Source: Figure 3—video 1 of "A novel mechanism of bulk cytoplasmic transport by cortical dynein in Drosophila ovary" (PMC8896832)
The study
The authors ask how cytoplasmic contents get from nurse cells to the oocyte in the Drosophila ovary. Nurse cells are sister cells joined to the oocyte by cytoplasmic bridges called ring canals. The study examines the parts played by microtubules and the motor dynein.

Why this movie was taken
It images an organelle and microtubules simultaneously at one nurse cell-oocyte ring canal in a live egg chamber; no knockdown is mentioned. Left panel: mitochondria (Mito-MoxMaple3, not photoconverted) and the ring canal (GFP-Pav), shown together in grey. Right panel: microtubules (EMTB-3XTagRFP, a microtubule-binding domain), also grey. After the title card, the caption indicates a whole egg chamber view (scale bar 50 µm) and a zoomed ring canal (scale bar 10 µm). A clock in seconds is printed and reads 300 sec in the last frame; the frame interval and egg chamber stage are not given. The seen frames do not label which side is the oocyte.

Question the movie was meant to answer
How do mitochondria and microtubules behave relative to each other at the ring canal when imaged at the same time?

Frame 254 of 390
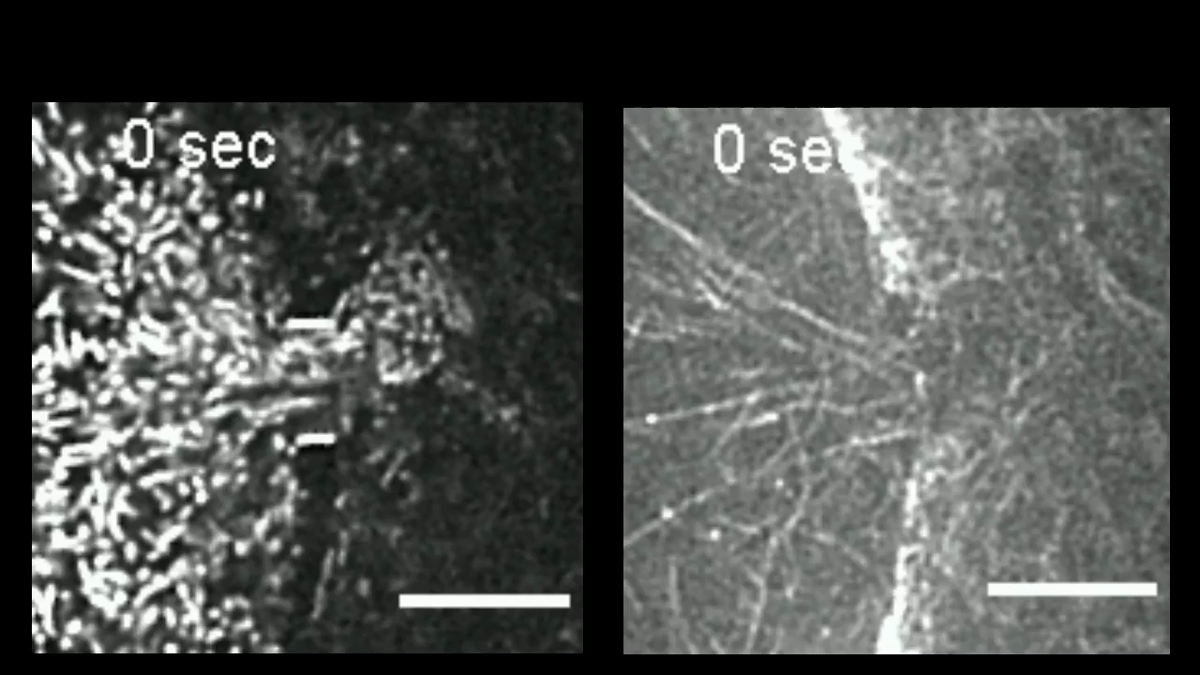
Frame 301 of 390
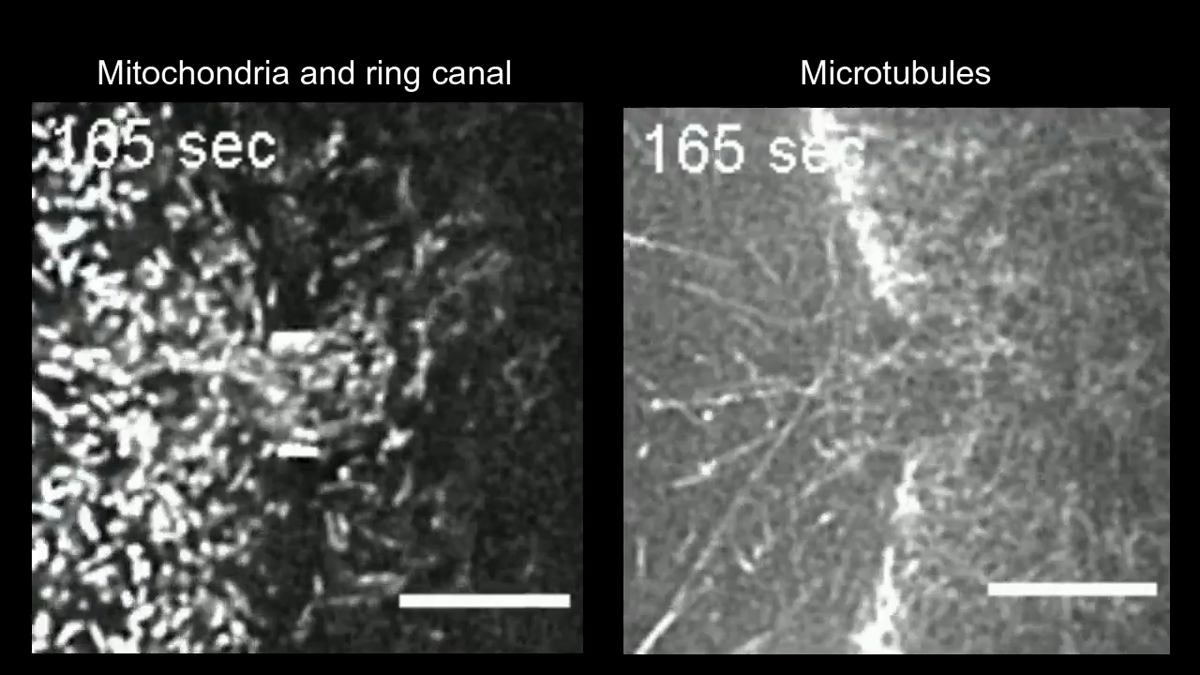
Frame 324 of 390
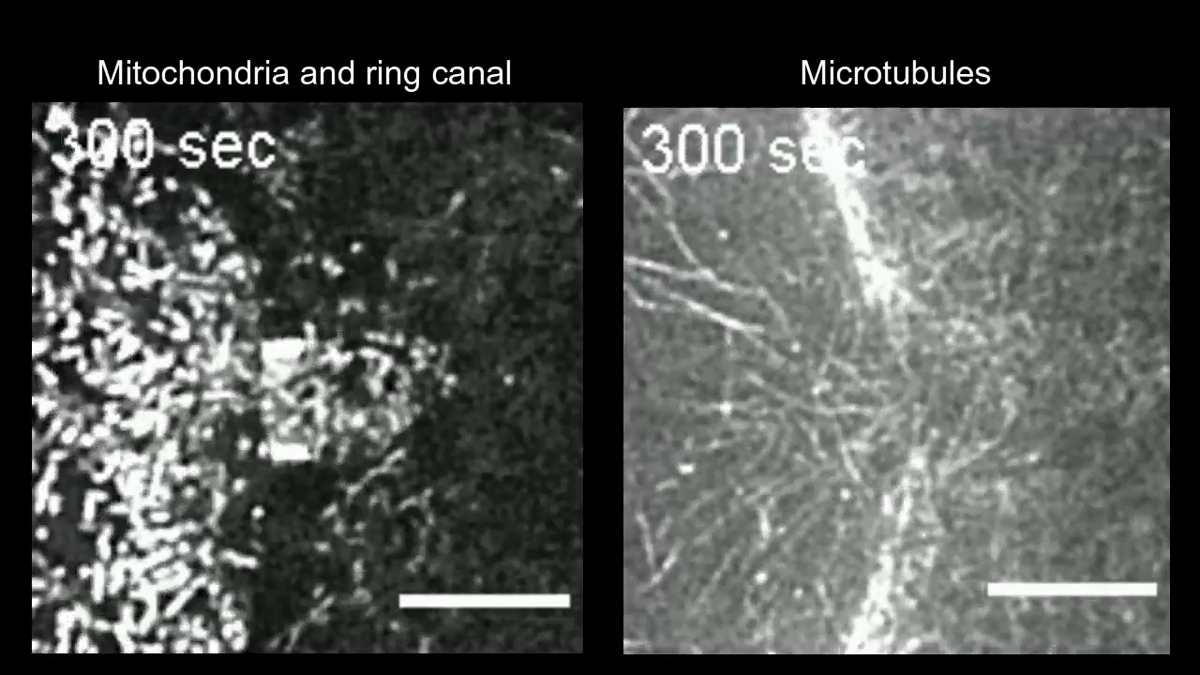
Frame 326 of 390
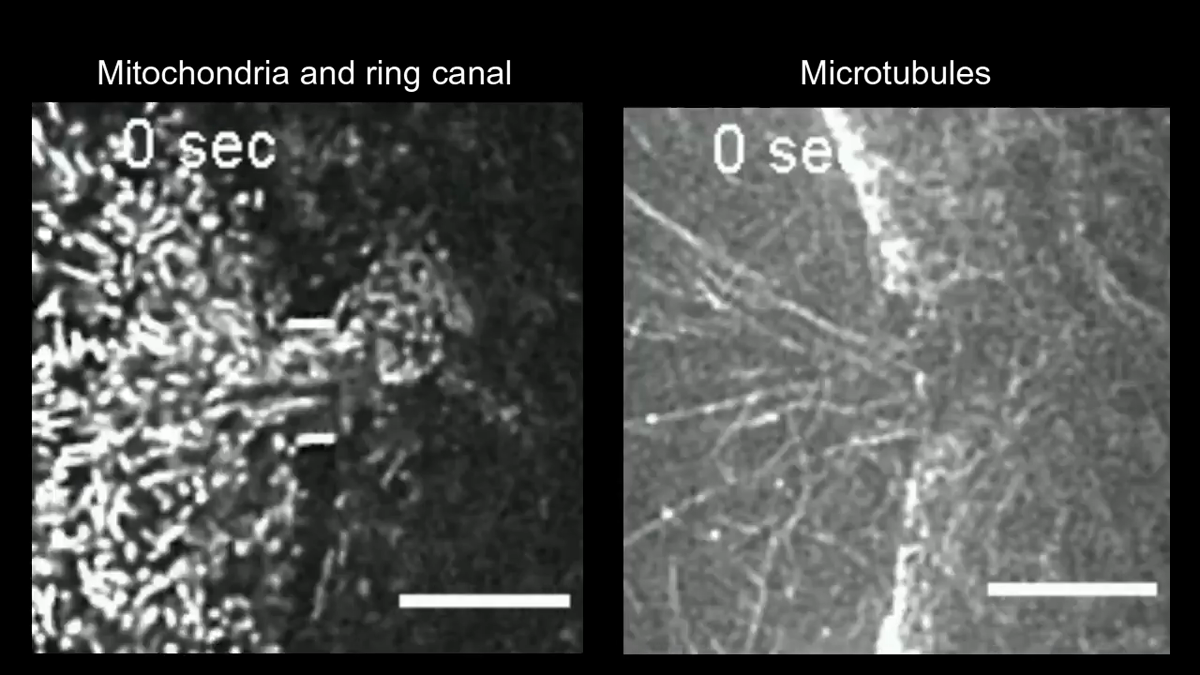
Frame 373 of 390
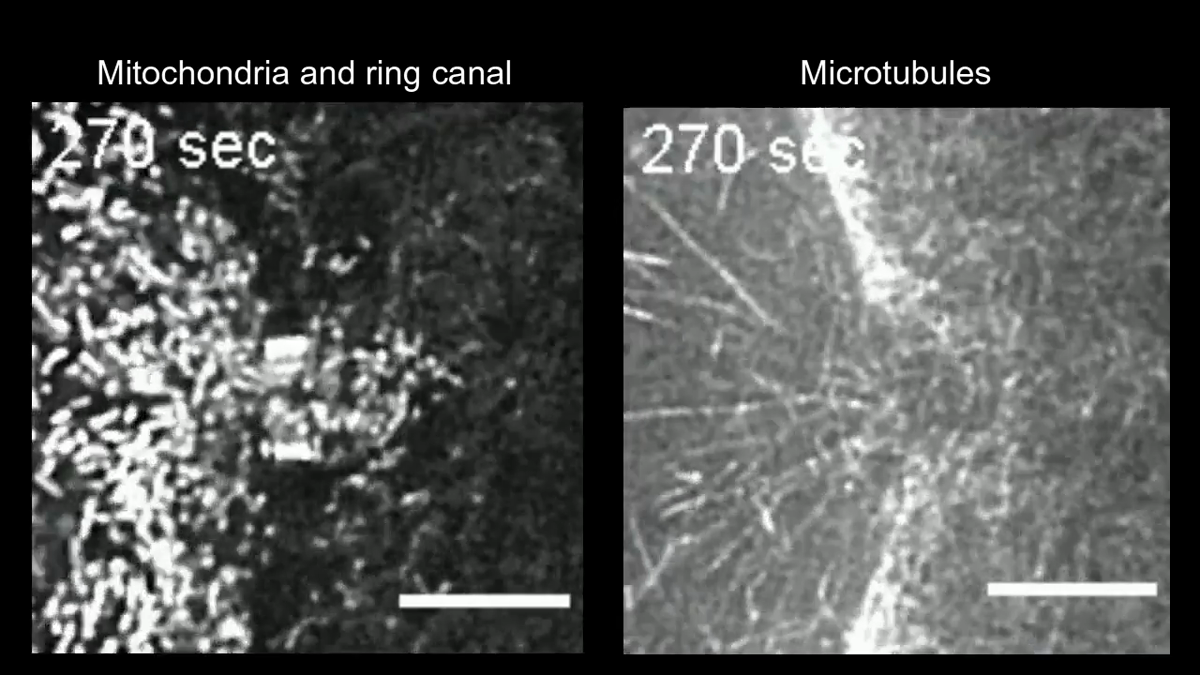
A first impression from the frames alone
Mitochondria stay lined up along the canal axis after the straight microtubule bundles have gone. Seen: at 0-20 s long straight bundles converge on the canal and elongated mitochondria lie along its axis. The bundles bend and regroup by 90-130 s and are largely lost by 165 s, yet many mitochondria in the opening stay axial to about 180 s, losing that order by about 220 s as inflow drops. Inference: extensional flow into a narrow opening may orient the organelles, so their alignment could serve as a passive gauge of flow rather than as evidence of tracks.

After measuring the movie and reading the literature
Mitochondria briefly line up in one egg-feeding bridge
In one of five bridges measured, mitochondria passing from a nurse cell towards the fly egg started out lined up along the bridge and lost that order within five minutes, but microtubules never disappeared beside them, so the movie does not show that flow alone lines them up.

The tests needed to prove that flow orients these mitochondria (inert rods, thin z-stacks, flow arrest during imaging) cannot be run on these movies, and the tests that could be run came out mostly against it.

A Drosophila nurse cell feeds the oocyte through a ring canal about 6 µm wide. The first reader proposed that mitochondria stay lined up in the canal after straight microtubule bundles have gone, so that alignment gauges flow and not tracks.

Half of the observation holds, in one canal. Mitochondria begin axially ordered (S 0.41 in the first minute) and end disordered (0.03 in the last). None of 240 overlapping nurse-cell patches matched that starting order or that fall. Depending on the window, order holds to about 150 s or falls earlier. Flow also slows, from 40 to 15 nm/s.

The other half fails. The first conspicuous bundles leave, but others replace them: microtubule convergence dips from 0.32 to about 0.2 and returns to 0.25-0.32, and ridge strength is flat. 'After the bundles have gone' never arrives, which removes the main argument against tracks.

Is flow the cause? Order and speed fall together over five minutes, but frame by frame they do not covary, and after detrending the relation is negative. An idealised strain estimate fits the first minute and misses later ones. Strong order recurs in none of four other canal sequences: 0.10 and 0.16 in controls, 0.24 in zip-RNAi, 0.15 in Dhc64C-RNAi. In the last, no displacement was detectable, yet order equals that of controls. Its mitochondria look rounder, so it is a weak control, but it gives the flow reading no help. Templating by microtubules has only slight support: local co-orientation exceeds time-shifted pairs by a few hundredths.

A technical rival remains serious. The ring's two bright sections move 18% closer and one doubles in thickness, mostly after 105 s, as if the optical section left the mid-plane or the ring tilted. Order tracks this, though it also falls with time once separation is allowed for.

The paper already concludes that cargo moves in bulk and not along stationary tracks; in the text passages and figures I examined it does not measure orientation. Mitochondria aligned with microtubules are known in melanocytes, and cytoophidia funnel through these canals. What is left is a real but small trend in 1 of 5 canals. Weak ordering in a constriction is my preferred cause (about 40%), not separated from focus change, unseen filaments or one unusual cohort.

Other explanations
1. Focal drift or ring tilt changing which mitochondria are in section, about 30%. For: bar separation shrinks 18% and bar thickness doubles, mostly after 105 s; in the wide window order also falls mainly after 150 s; rho 0.65 with separation. Against: order still falls with time given separation (-0.50); lumen contrast is fairly stable (0.45 to 0.38).
2. Microtubule templating or steric co-alignment, about 20%. For: same-time fan co-orientation 0.05-0.08 against 0.02-0.04 for time-shifted pairs; first-minute lumen 0.115 against 0.059, SD 0.075; early bundles leave as order later falls. Against: small values; microtubule radial order recovers while mitochondrial order is lost; no lead or lag above 0.2. Dim lumen filaments are not excluded.
3. One unusual cohort of mitochondria, about 10%. For: few organelles fit in the lumen; 0 of 4 other sequences match. Against: exceeds the autocorrelated null.

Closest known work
PMC8896832 (source, opened): same movie; cargo dragged in bulk by moving microtubules, not carried on stationary tracks. It does not measure orientation.
PMC10008531 (passages opened; nearest for the measurement): in Xenopus melanocytes mitochondria co-orient with microtubules (RMSE 8.95 degrees), lost in nocodazole (54.7). Differs: no bulk flow, other cell; supports templating.
PMC6403103 (passages opened): long cytoophidia 'funnel through the ring canals' and end tightly bundled in the oocyte. Differs: no order or flow measured in the passages read.
PMC5869621 (abstract only): simulated rods near a wall under shear. Physics only.
Left as new: one five-minute record of mitochondrial order in one canal.

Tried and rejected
Axial order in the fan was supplemented by radial order, since fibres converge. Whole-pixel displacement was too coarse; redone sub-pixel relative to the ring. First analysis of other movies mixed mouth and plume where the axis flipped; redone. Lag between mitochondrial and microtubule order over +/-60 s: none above 0.2 in size. Panel-offset scan raised co-orientation only slightly. My earlier draft said much of the order was lost before the ring profile changed; withdrawn, because order shows no trend in the first 60 s (rho -0.02), the wide window holds to 150 s and one outlier lowers the narrow window.

